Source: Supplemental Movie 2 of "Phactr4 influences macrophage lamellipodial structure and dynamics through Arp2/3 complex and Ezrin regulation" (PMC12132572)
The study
The authors deplete Phactr4 with siRNA in mouse bone marrow-derived macrophages and examine cell shape, migration, phagocytosis and cell-edge movement.

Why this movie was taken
It is the phagocytosis assay. Left panel: cells given non-targeting control siRNA (siControl). Right panel: cells given Phactr4 siRNA (siPhactr4). The matching figure uses immortalized macrophages. Cells sit on fibronectin-coated glass, and 6 µm beads carrying the complement protein iC3b were added just before imaging. Grey is relief contrast, showing cells and beads. Red is pHrodo on the beads, a pH-sensitive dye used to report a bead's arrival in the phagolysosome. 20x objective. Scale bar 50 µm. The methods give one image every 15 min for 16 h, but the file has 97 frames, which does not fit both figures (15 min steps would span 24 h), so the exact timing is unsure. No clock is printed.

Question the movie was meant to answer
How do control and Phactr4-depleted macrophages interact with the beads, and does bead uptake differ between them over time?

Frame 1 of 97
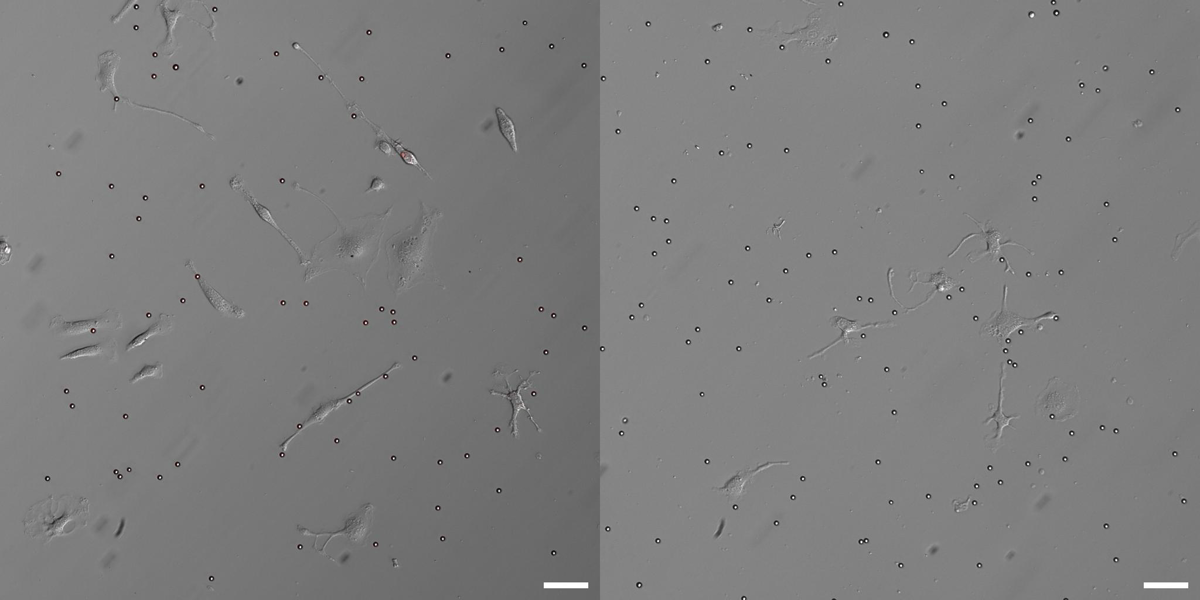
Macrophages on fibronectin are at the start of a hunt for beads coated with iC3b, the complement fragment that marks a target for engulfment. From other work, iC3b binds complement receptor 3 (integrin αMβ2), which signals to actin so that the membrane wraps the particle and draws it in. The phagosome then fuses with lysosomes and acidifies, which should brighten pHrodo. Because the beads sit on the glass, a cell must first reach one by crawling or extending a process, so search, capture and engulfment all depend on actin. Phactr4 binds both actin and the phosphatase PP1, and in other cells it promotes cofilin activation and so actin turnover. Its loss could affect any of these steps.

At this moment most beads lie free in both populations. Control cells vary from spindles to broad, thin sheets, and one is branched; a long spindle already has several beads against it. One control cell has a faint granular pHrodo-channel patch in its body but no bead there, so this is not an uptake event. Free beads glow faintly in the control field but not at all in the depleted one, so the two signals are not set to the same baseline; only strong brightening can be compared. Many Phactr4-depleted cells have small bodies with narrow, branched arms, some beside beads. They are also fewer here, so uptake must be judged per cell and per contact.

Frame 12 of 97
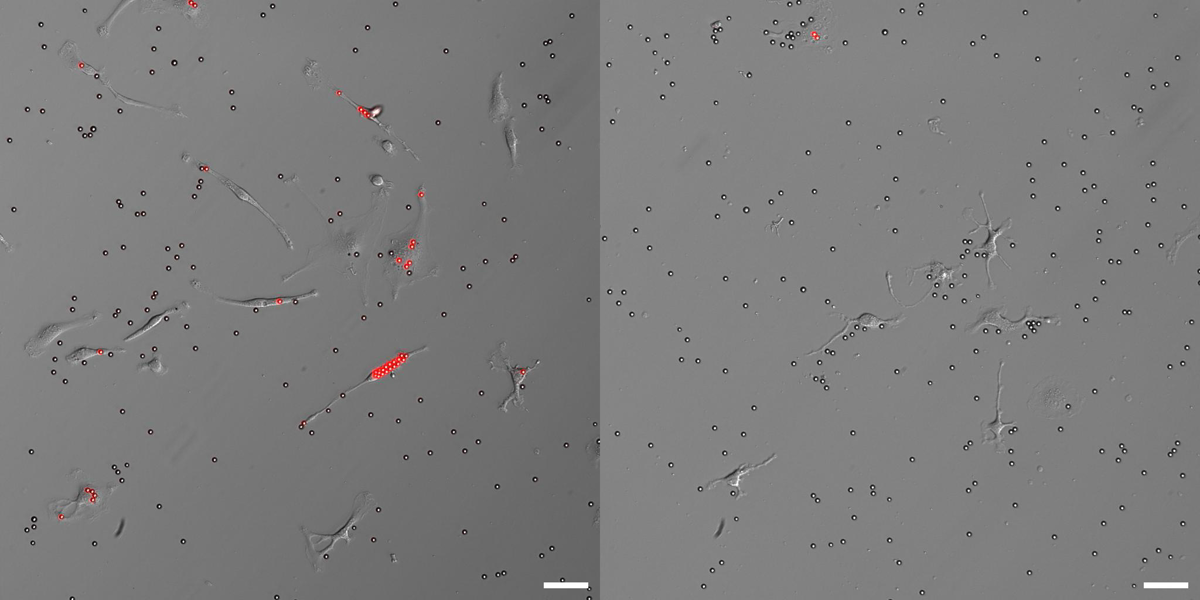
Control macrophages are now taking beads through the whole pathway, from capture to acidification. The long spindle cell is the most active: pHrodo brightens on beads along its arm by frame 3, the row extends to the cell body by frame 7, and more than a dozen bright beads are packed there by frame 12. Dynein on microtubules, perhaps helped by actomyosin contraction, probably hauls the phagosomes inward. In the broad sheet-like cell, beads arrive dark and several brighten a few frames later, consistent with a lag for phagosome closure and lysosome fusion. Many control cells now hold bright beads, but some remain empty. Controls also proliferate: a bead-free cell pinches in two at frame 2, forms two rounded daughters at frame 3, and these respread from about frame 5, still without bright beads.

More beads have settled in both populations, yet beads clustered against Phactr4-depleted cells mostly stay dark for several frames. Only the cell at the upper edge, which gathered many, shows a bright bead at frame 11 and a pair by frame 12. So contact alone does not explain the gap; firm binding, engulfment or later acidification may be slowed, and pHrodo cannot separate these.

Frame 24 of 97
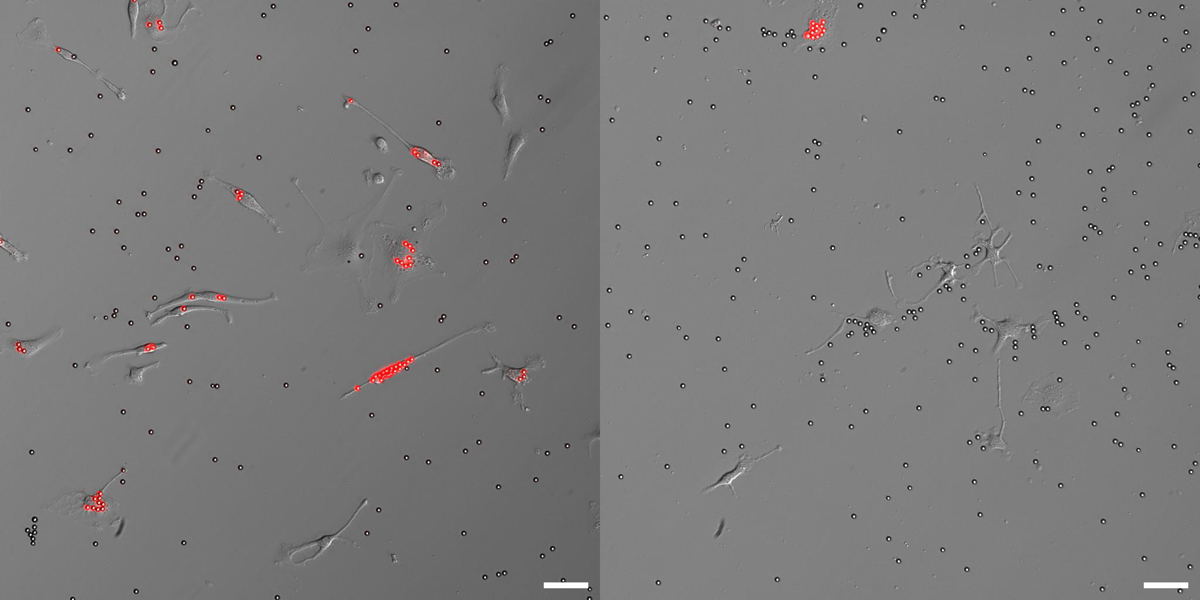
Control macrophages are now combining crawling with clearance, and uptake spreads to more cells. One slender spindle carries a bright bead from the end of its process to its cell body within about two frames, and a bead on an arm of the sheet-like cell joins the central cluster by about frame 20. This fits inward phagosome transport, helped by tail retraction. A rounded cell respreads with a broad front while keeping bright beads, so its load does not stop it moving. The packed spindle gains little, perhaps because it has cleared its surroundings or is nearing capacity.

Among Phactr4-depleted cells, the upper-edge cell goes from two bright beads to more than ten, so depletion does not abolish engulfment or acidification; knockdown may be weaker there. A second cell, mostly outside the field on the side away from the controls, also has a bright bead at its visible part from frame 18, which then passes out of view by about frame 21. So two cells have now acidified beads. The central cells stay almost in place and gather more beads, yet these remain dark, mostly along arms and margins. That position favours contact without efficient engulfment, though dark internal beads cannot be excluded.

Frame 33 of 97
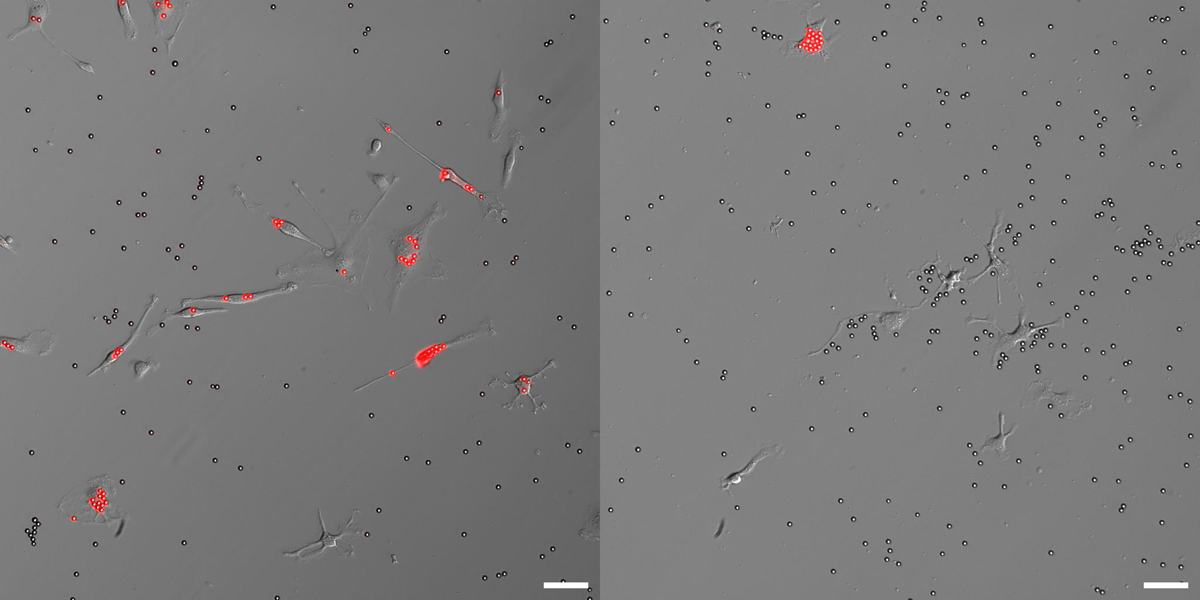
Control macrophages are still processing beads, and one bead now shows the order of steps. It lies on the glass ahead of an arm of the large, thin central cell until the arm tip spreads over it at about frame 25; it is faint at frame 26, bright at frame 27, and reaches the cell body by frame 33. Here capture and the start of acidification take only a frame or two, and acidification begins at the periphery and continues alongside inward transport, probably driven by dynein. A previously empty spindle, one daughter of the early division, also gains a bright bead. The packed spindle draws its load into a compact mass as it shortens, leaving one bright bead in its trailing process; the blurred signal there probably reflects stacked beads, not more uptake.

Among Phactr4-depleted cells, the central cells gather more beads, some now crowded close to the cell bodies, yet none clearly brightens. Crowding does not show that these beads are held, so weak binding, failed closure or blocked maturation could all explain it. A small cell steadily draws in the long process it had stretched toward a neighbour, from about frame 30 to frame 33, so these cells still remodel their arms. The upper-edge cell, compact and full of bright beads, is the only positive one still in view.

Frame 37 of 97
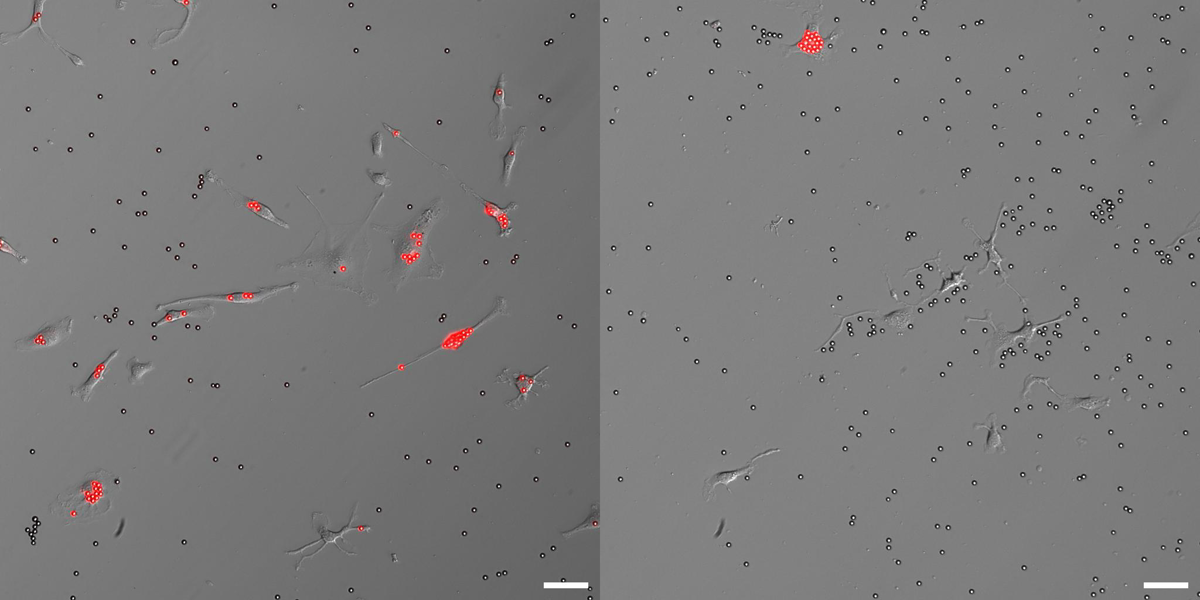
Two more control macrophages now acidify beads, and both do so in their outer regions. The branched cell, empty before, spreads an arm tip over a free bead at frames 33 to 34; the bead turns faintly positive for pHrodo at frame 34 and is bright by frame 35. A slender spindle takes a bead that was dark at its edge at frame 34, and pHrodo appears on it at frame 35 and strengthens by frame 37. Capture, closure and the first acidification can therefore all fit within a frame or two of contact.

Loaded cells keep crawling. One spindle pulls its body forward and its tail thins, while the bead near the tail's end barely moves; that tail is probably held by adhesions that have not released. The packed spindle flattens and its beads become distinct, which supports stacking.

Phactr4-depleted cells extend and withdraw arms, yet no new bead brightens. Some dark beads beside the central cells shift or leave between frames, so firm attachment may be impaired as well as engulfment.

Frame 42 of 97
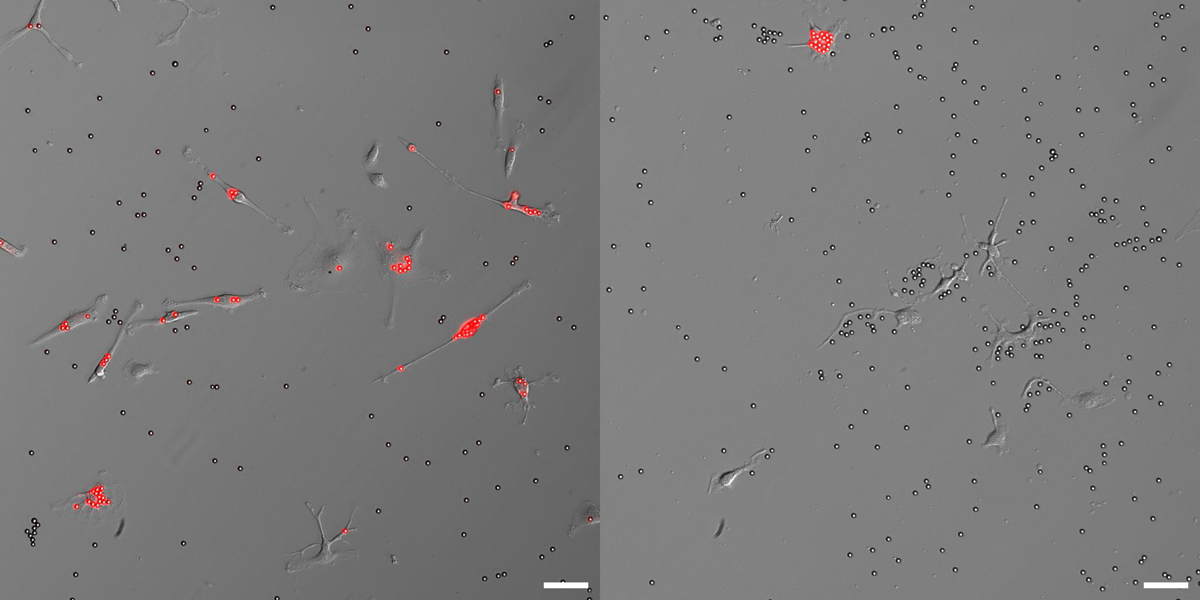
Control macrophages are now finding beads with their process tips, then bringing the cell body to the catch. A loaded spindle reaches a small group of dark beads, and a bead at its tip turns pHrodo-positive by frame 39. By frame 42 the body has advanced toward that bead while a thin tail stretches behind, so here locomotion, as well as vesicle transport, closes the gap. Another spindle elongates toward a free cluster and shows an extra bright bead near that end. In the broad central cell, bright beads settle into an arc, probably around the nucleus, where late phagosomes and lysosomes usually gather. A compact loaded cell stretches out, spreading its beads into a row.

Among Phactr4-depleted cells, more beads crowd against the central group, but none brightens. Free beads nearby drift and clusters disperse while this crowd persists, which makes weak tethering plausible again. The upper-edge cell puts out short spikes and keeps its acidified load.

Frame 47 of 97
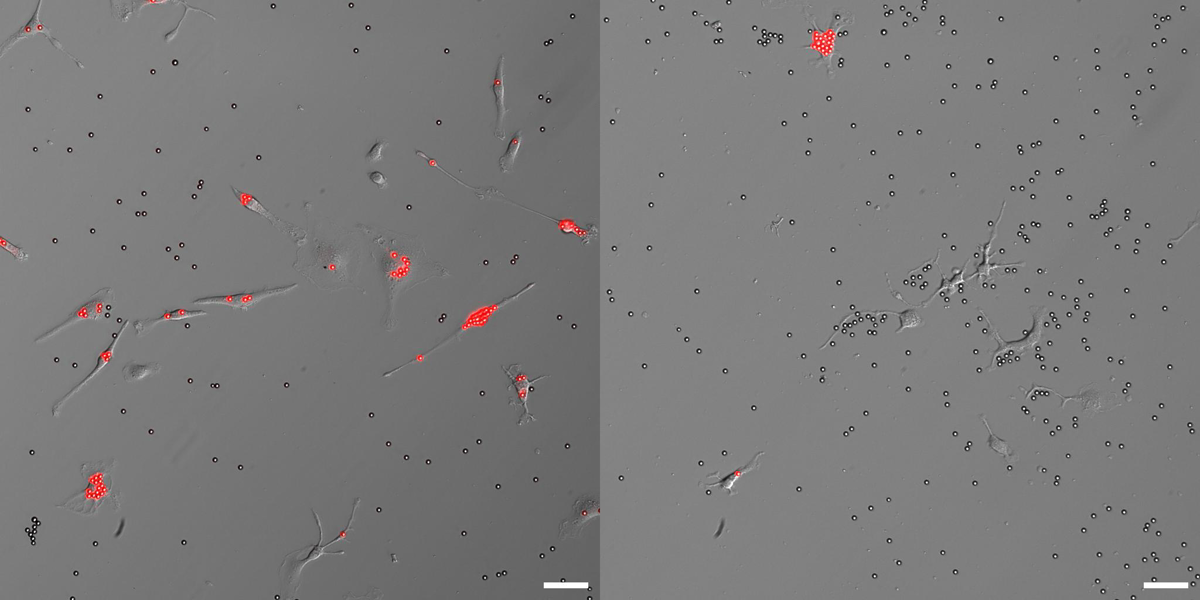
A Phactr4-depleted macrophage well inside the field now acidifies its first bead, so uptake is not confined to cells at the edges. The isolated spindle far from the central group has a dark bead against its process at frame 43; that bead is fully bright at frame 44 and stays with the cell body to frame 47. Contact, closure and acidification here take about one frame, as fast as in controls. Depletion therefore looks more like a low probability of completing uptake per contact than an absolute block or a uniformly slow pathway, although uneven knockdown could also explain it. The central cells keep reshaping among many beads, still without clear brightening.

Among control macrophages, the spindle that had reached toward beads withdraws that process; its tip bead joins the body by about frame 44, and the body moves back, leaving the dark beads uncollected. Process retraction can thus deliver cargo as well. Another cell crawls onward, stretching its thin tail, whose bead now creeps after the body, probably because rear adhesions are slipping. A spindle beside a free cluster shows more bright beads, probably fresh uptake.

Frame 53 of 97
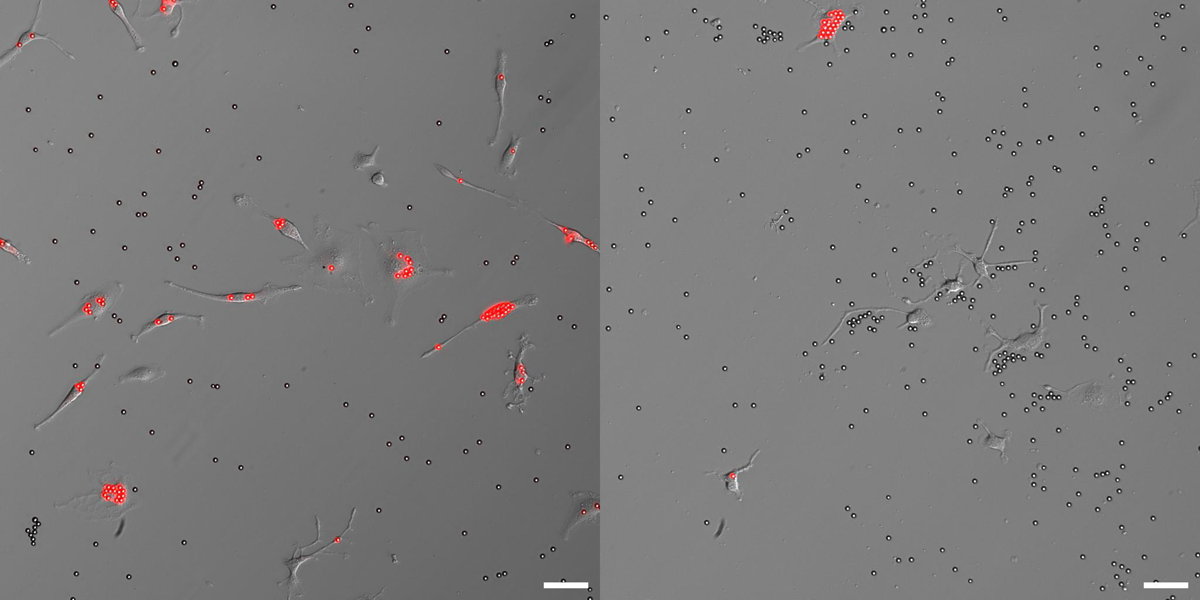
Control macrophages are mostly relocating their cargo now, with little clear new acidification. The spindle with the very long thin tail reels it in: the tail end advances, but its pHrodo-bright bead moves faster, so the gap between them widens from about 16 to about 30 µm between frames 47 and 53. This fits inward transport or flow along the tail added to rear detachment and contraction. The packed spindle moves as a unit, its blunt front, body and trailing bead advancing together, so a full load still does not stop crawling. Another loaded spindle advances until about frame 51, when its front meets the thin neighbouring cell, then stalls; contact inhibition is possible, but one pause cannot establish it.

Phactr4-depleted cells still reshape their arms, and one small spindle shortens, but uptake does not spread. The curved central cell gathers a denser crowd of beads, all dark. Beads in the crowd also shift between frames, so they look loosely gathered there, not carried inside. The isolated cell keeps its single bright bead as its body compacts, so acidification there is sustained.

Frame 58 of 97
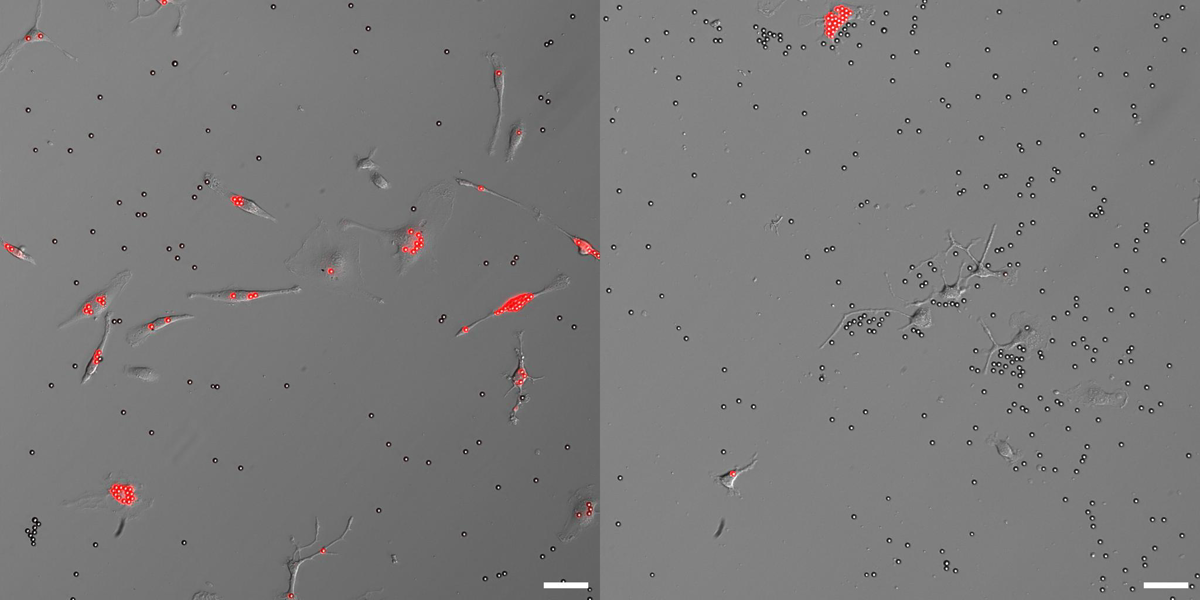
Control macrophages are changing direction, and cargo-laden cells repolarise readily. The spindle that had stalled against the thin neighbour pulls back, compacts at frame 54, then crawls away with its bright beads, once behind its front, now on the leading side, and its new front covers a free bead by frame 58. This reversal strengthens contact inhibition of locomotion, although chance turning remains possible. The broad central cell spreads a thin sheet by frame 55, then withdraws its opposite tail by frame 57 while its arc of beads travels with the body. Another loaded spindle also extends toward free beads first and retracts its rear later, consistent with actin-driven protrusion followed by contraction and adhesion release. In the spiky cell a faint pHrodo patch runs out along its lower process from frame 55, but no bead is in it, so it is probably acidic material leaving the body, not a new phagosome.

Phactr4-depleted cells remodel too: the curved cell contracts and re-forms narrow arms beside its bead crowd, which stays dark, so shape change alone is not enough to complete uptake. A neighbouring cell spreads a thin veil from one arm by frame 58, and a bead under its tip shows a trace of pHrodo. The two bead-positive cells in view keep their signal.

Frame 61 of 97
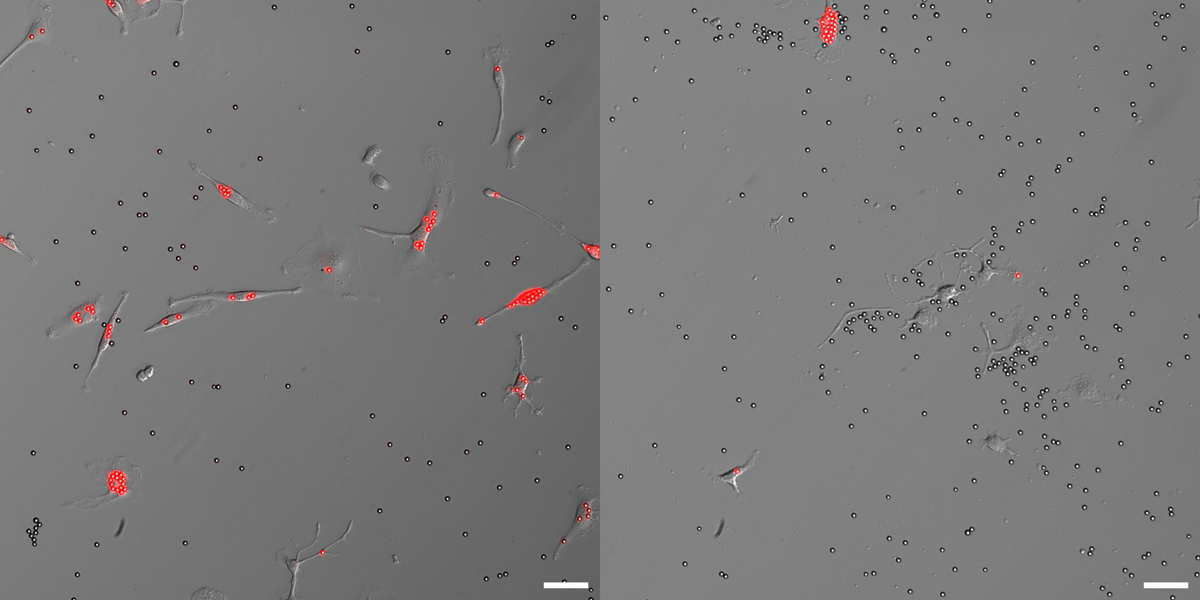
A control macrophage without pHrodo-positive beads now appears to be dividing. It is flat at frame 58, rounds up at frames 59 and 60, and is two-lobed at frame 61. This sequence fits mitotic rounding followed by cytokinesis, as in the pair that formed at the start of the movie; two respreading daughters would confirm it. Division also means that cell number and bead load per cell can change during the assay.

Loaded control cells again reverse easily, and capture continues: the spindle that turned back has the bead from under its front in its row, with a first trace of pHrodo, at frame 59. The small spindle with two bright beads narrows its former broad front into a tail and spreads its opposite end by frame 60, while its beads stay in the body. The broad central cell elongates, pulling its perinuclear arc of beads into a line.

Among Phactr4-depleted cells, the central group completes its first clear uptake. The bead at the tip of a veil-ended arm, barely positive at frame 58, is bright at frame 59 and remains in that thin tip through frame 61. Capture and acidification at the periphery are therefore fast when they succeed. The surrounding crowd stays dark.

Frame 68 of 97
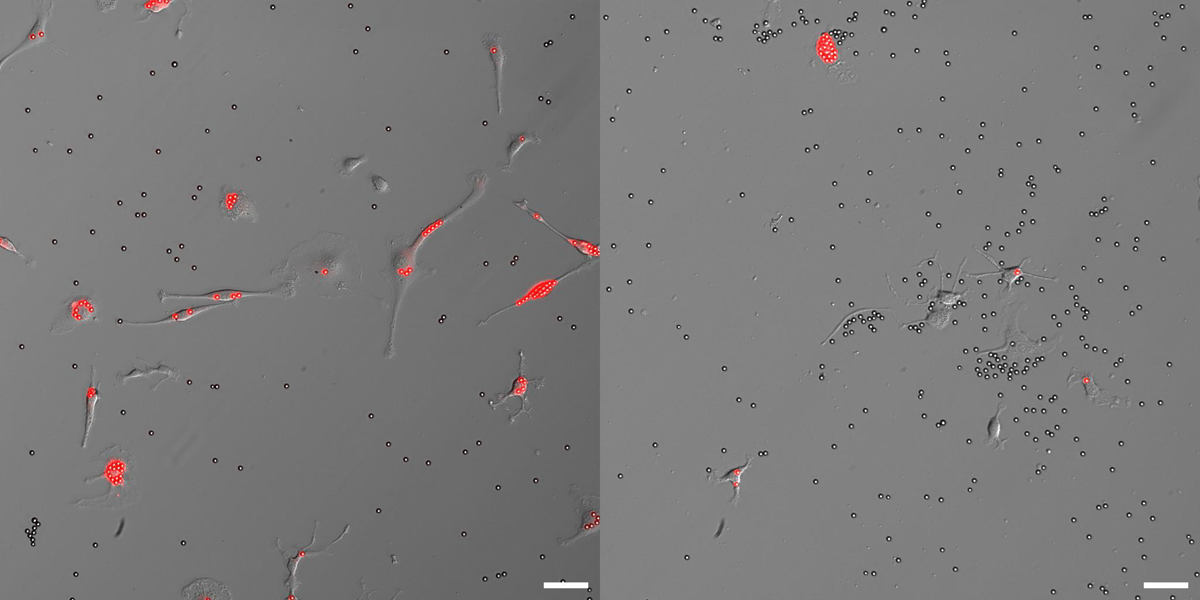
Uptake is now spreading among Phactr4-depleted macrophages, which favours inefficient completion over a fixed block. A thin cell beside the central group touches a dark bead at its margin at frame 63, shows it bright at frame 64, and keeps it as it contracts into a more compact body. The isolated cell gains a second bright bead at frame 64, in a second process, and draws it toward the body. In the radiating cell, the bead that acidified at an arm tip has been brought into the body by frame 63, so inward transport works after depletion too. The large crowd nearby stays dark.

Among control cells, the rounded pair begins respreading at frame 63 and by frame 68 forms two thin, irregular bodies that still touch, which supports completed division. The broad central cell withdraws one arm and drives a long process in a new direction. The packed spindle's trailing bead joins its main load, and the long-tailed cell also brings its tail bead closer, consistent with continued rear retraction.

